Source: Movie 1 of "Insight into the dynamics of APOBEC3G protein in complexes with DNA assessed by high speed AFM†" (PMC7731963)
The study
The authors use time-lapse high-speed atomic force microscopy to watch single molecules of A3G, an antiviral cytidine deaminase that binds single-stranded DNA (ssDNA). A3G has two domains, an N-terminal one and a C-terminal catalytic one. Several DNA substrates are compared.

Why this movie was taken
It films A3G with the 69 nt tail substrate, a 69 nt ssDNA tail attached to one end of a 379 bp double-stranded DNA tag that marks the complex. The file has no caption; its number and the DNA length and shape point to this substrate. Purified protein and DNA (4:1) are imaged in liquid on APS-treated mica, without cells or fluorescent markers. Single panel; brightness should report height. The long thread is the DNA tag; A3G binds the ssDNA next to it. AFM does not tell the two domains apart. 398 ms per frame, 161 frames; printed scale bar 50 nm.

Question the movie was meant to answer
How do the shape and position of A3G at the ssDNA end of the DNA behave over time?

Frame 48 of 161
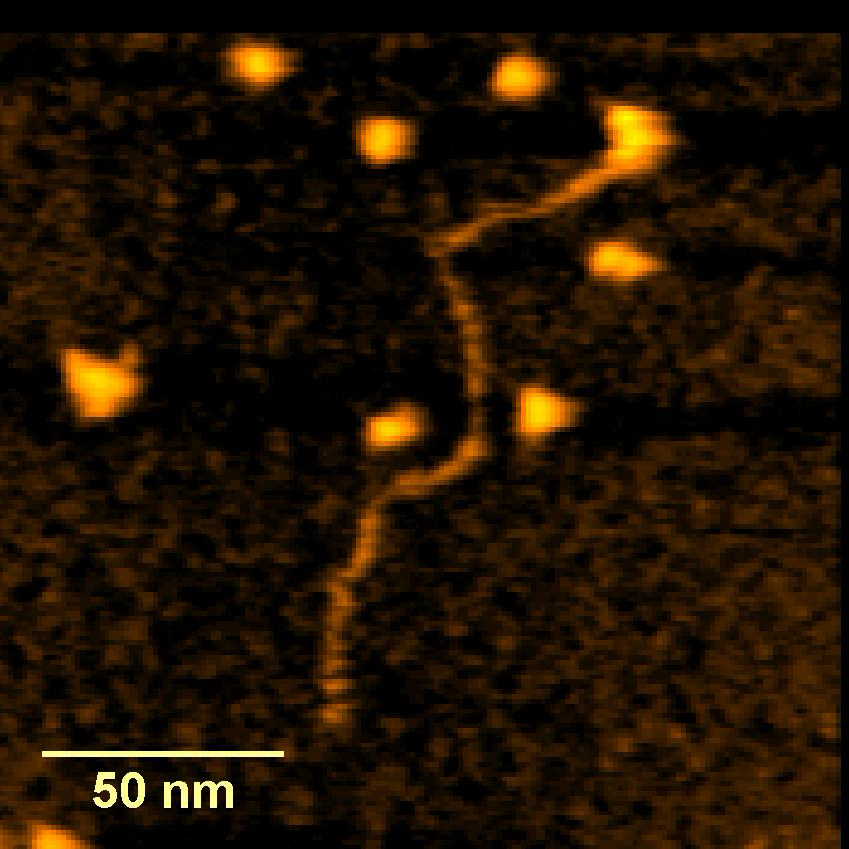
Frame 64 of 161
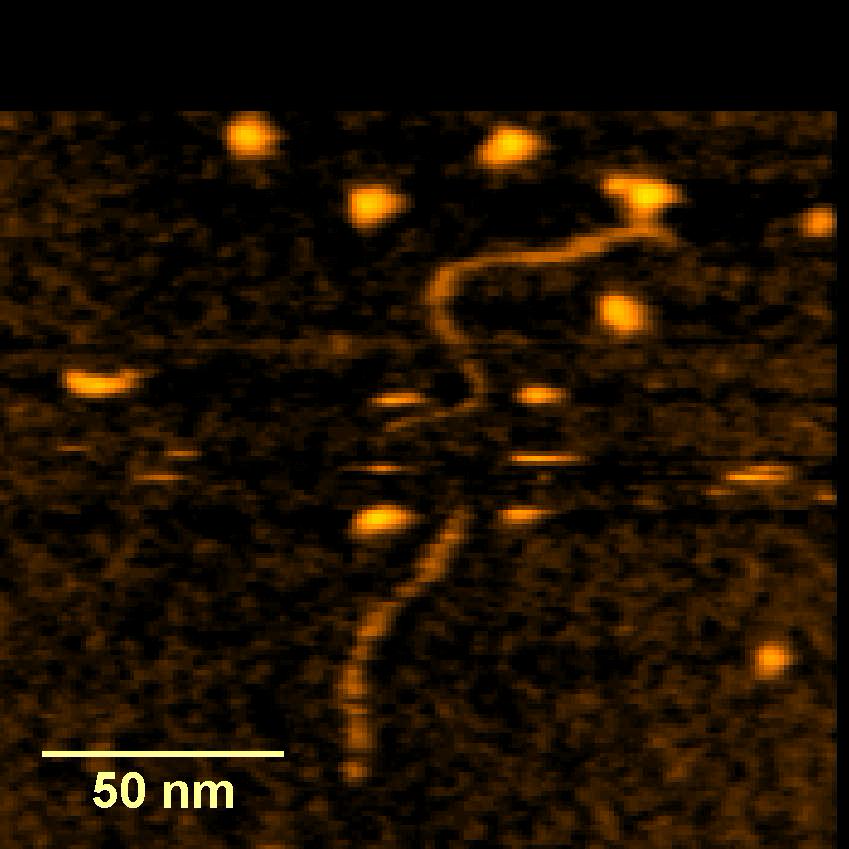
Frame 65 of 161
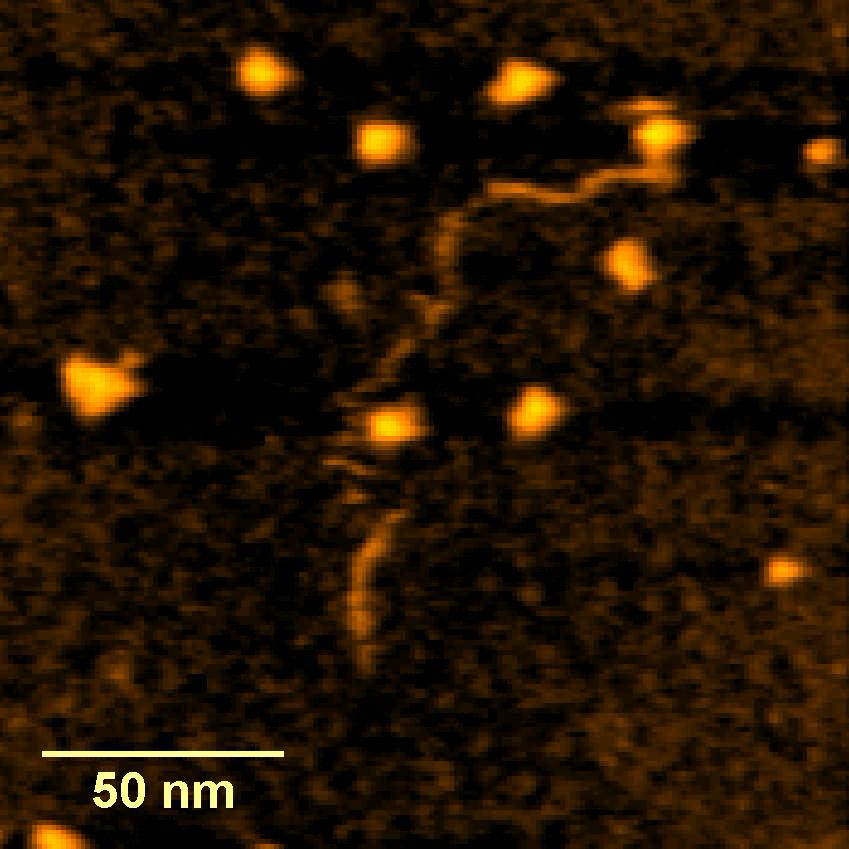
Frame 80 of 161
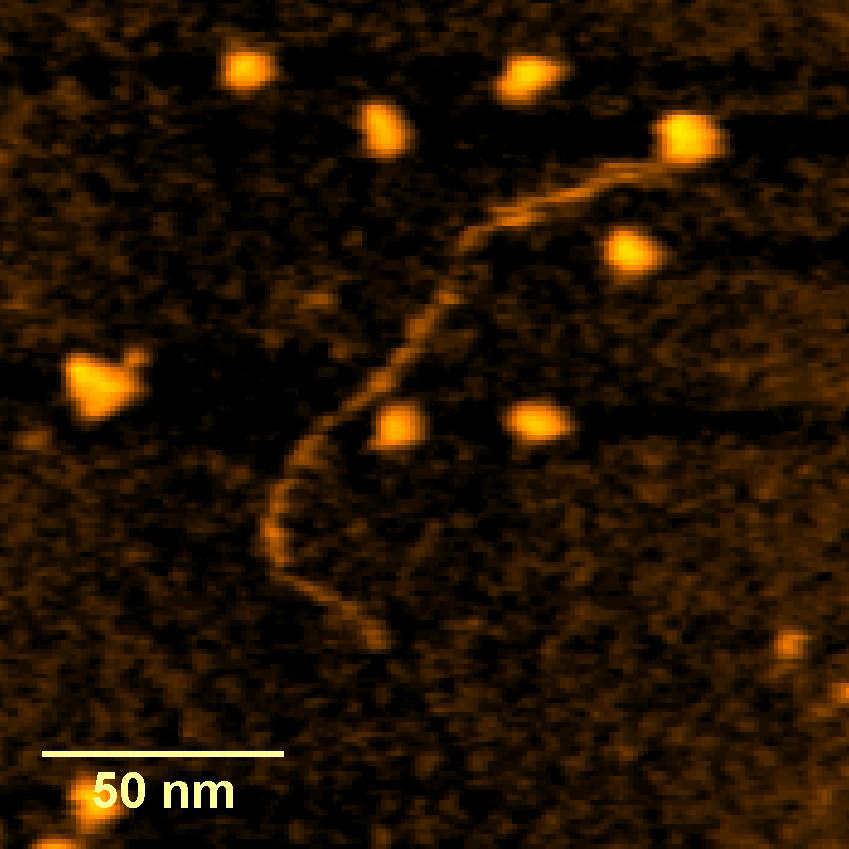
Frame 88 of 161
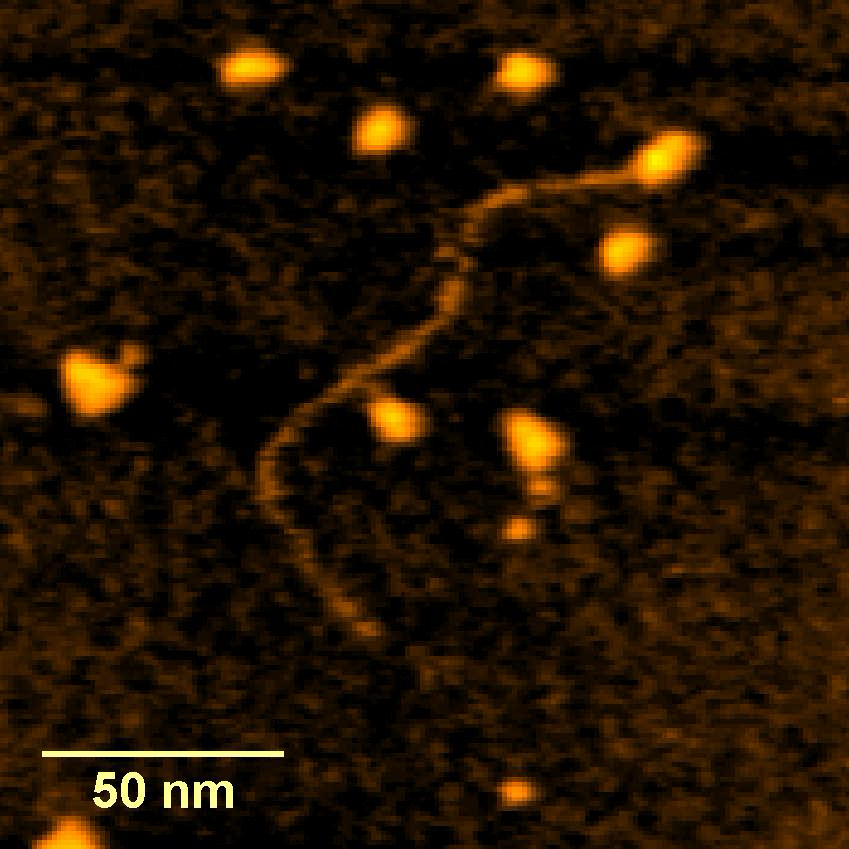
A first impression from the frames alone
A3G stands off the duplex tip on a stem of intermediate height, then reseats: a possible excursion along the ssDNA tail. Seen: in frame 64 A3G sits on a narrow neck with DNA reaching past it. In frame 74 an upper lobe, a main body and a lower stem line up away from the tip. In frame 78 a dimmer stem about 7 nm long separates the body from the duplex. By frame 80 the rounded protein is directly on the tip. The stem is dimmer than A3G but broader than the duplex. Established: A3G is known to move along ssDNA by sliding and jumping. Inference: A3G may have slid out along the tail and returned, with the stem being coated or folded ssDNA. A domain left at the junction or a second A3G would look similar.

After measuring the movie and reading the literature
A protein on a short stalk at DNA's end
In one filmed complex the DNA-binding protein A3G stood a few nanometres off the double-stranded DNA end on a short, low stalk for 16 frames and then closed onto it, but a wider side-on pose was common before and returned later, so a slide along the single strand and back is not shown.

What the stem is made of could not be tested. The tail-length comparison was not possible and the contour-length test failed. What follows concerns one molecule in one movie.

A3G is a two-domain protein that binds the single-stranded tail at one end of a duplex tag. The first reader saw it stand off the tip on a stem, then reseat by frame 80, and suggested a trip along the tail.

The observation holds. The gap between the body of A3G and the duplex axis is at least 2.5 nm in 15 of 16 frames from 64 to 79, median 4.6 nm, and it closes from 2.9 to -1.1 nm between frames 79 and 80. The neck in that gap levels off well above what free particles show at the same distance. It is only slightly higher than the duplex, 94 against 84 in colour value, and wider. Frame 64 is partly spoiled by feedback stripes, but the neck does not rest on it.

The window is not unique. A gap of at least 2.5 nm also occurs in 32 of 63 earlier frames and 7 of 10 late frames, but in only 2 of 72 frames from 80 to 151. The offset of the A3G peak is about as large before the window as within it. So the complex spends much of the movie side-on, then a long time in line, then side-on again.

The reasons to think of an excursion are that the gap is about twice its earlier median in 64-79 and closes sharply. The reasons against it are the earlier and later gaps and the unchanged peak offset. The body is also smaller in 64-79 than before, 62 against 75-77 nm2, which could mean protein in the stem. Yet the area is still only 66 nm2 without a stem in 88-151, and the stem is lower than almost any domain the paper measured. In 157-158 a separate thread about 10 nm long leaves the same tip, which suggests DNA beyond the attachment; whether it is tail or duplex is not known.

I favour a short nucleic-acid link and a change of pose (about 40%), over a domain in the stem (25%) and a slide and return (20%).

The source paper notes that one domain changes position relative to the tag and plots inter-domain distance and height, but not distance to the tip or a stem. Optical tweezers already show A3G compacting and looping ssDNA. What is left as new is a measured gap and stem in one molecule. A labelled or blocked tail end, with several molecules for each tail length, would decide.

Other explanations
(1) Slide out along ssDNA and return, about 20%. For: gap enlarges to 4.6 nm in 64-79 and closes between 79 and 80; sliding of A3G is known (PMC6946564). Against: gap at least 2.5 nm in 32/63 earlier frames and 7/10 late ones; peak offset does not grow. Contour difference 64-79 minus 88-151 has a 95% interval of -7.9 to +19.8 nm, so it decides nothing.
(2) One domain, or part of A3G, left in the stem, about 25%. For: body area smaller in 64-79 (62 against 75-77 nm2), stem wider than duplex, domain separation 3-9 nm (Fig. 3). Against: body:stem colour height about 2.5, while paper h1:h2 is almost all below 1.6 (Fig. 8) and domains are about 6-10 nm high (Fig. S4); area is also only 66 in 88-151 with no stem and 44 in 152-161, so area does not track the stem cleanly; two lobes are already visible above the stem in 67, 73-75.
(3) Second A3G or contaminant, about 5%. Much lower than neighbouring A3G.
(4) Tip shape, line-flattening or feedback artefact, about 10%. Real for right-pointing cusps, dark rows and frame 64; free particles measured the same way lack the plateau.

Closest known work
Nearest opened: PMC7731963 (source): same complex, domains moving relative to the tag and one domain projecting off the DNA; left as new is only the measured gap, the low stem and its return, in one molecule. PMC6946564 (opened, passages): A3G compacts ssDNA and stabilises loops, NTD holds while CTD samples; no image of a tail-end complex in the passages. PMC4621513 (opened, passages): A3G with a 69 nt overhang, two binding modes; no time-lapse stem in the passages. PMC4894433 and PMC4703863 seen as abstracts only: RecG moving from fork to duplex by AFM; AID sliding on ssDNA by FRET.

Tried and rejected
Path kymograph with fixed thresholds: too noisy. Duplex contour length: first tracer greedy (about 150 nm against roughly 129 nm expected), refined one broke at dim gaps (SD about 20 nm); both discarded. The 25 nt movie as a control: wrong paths, not used. Fiducial windows in a check picked the wrong particle; corrected for checks. My earlier wording 'window not special' and 'closing only gradual' is withdrawn after a check.

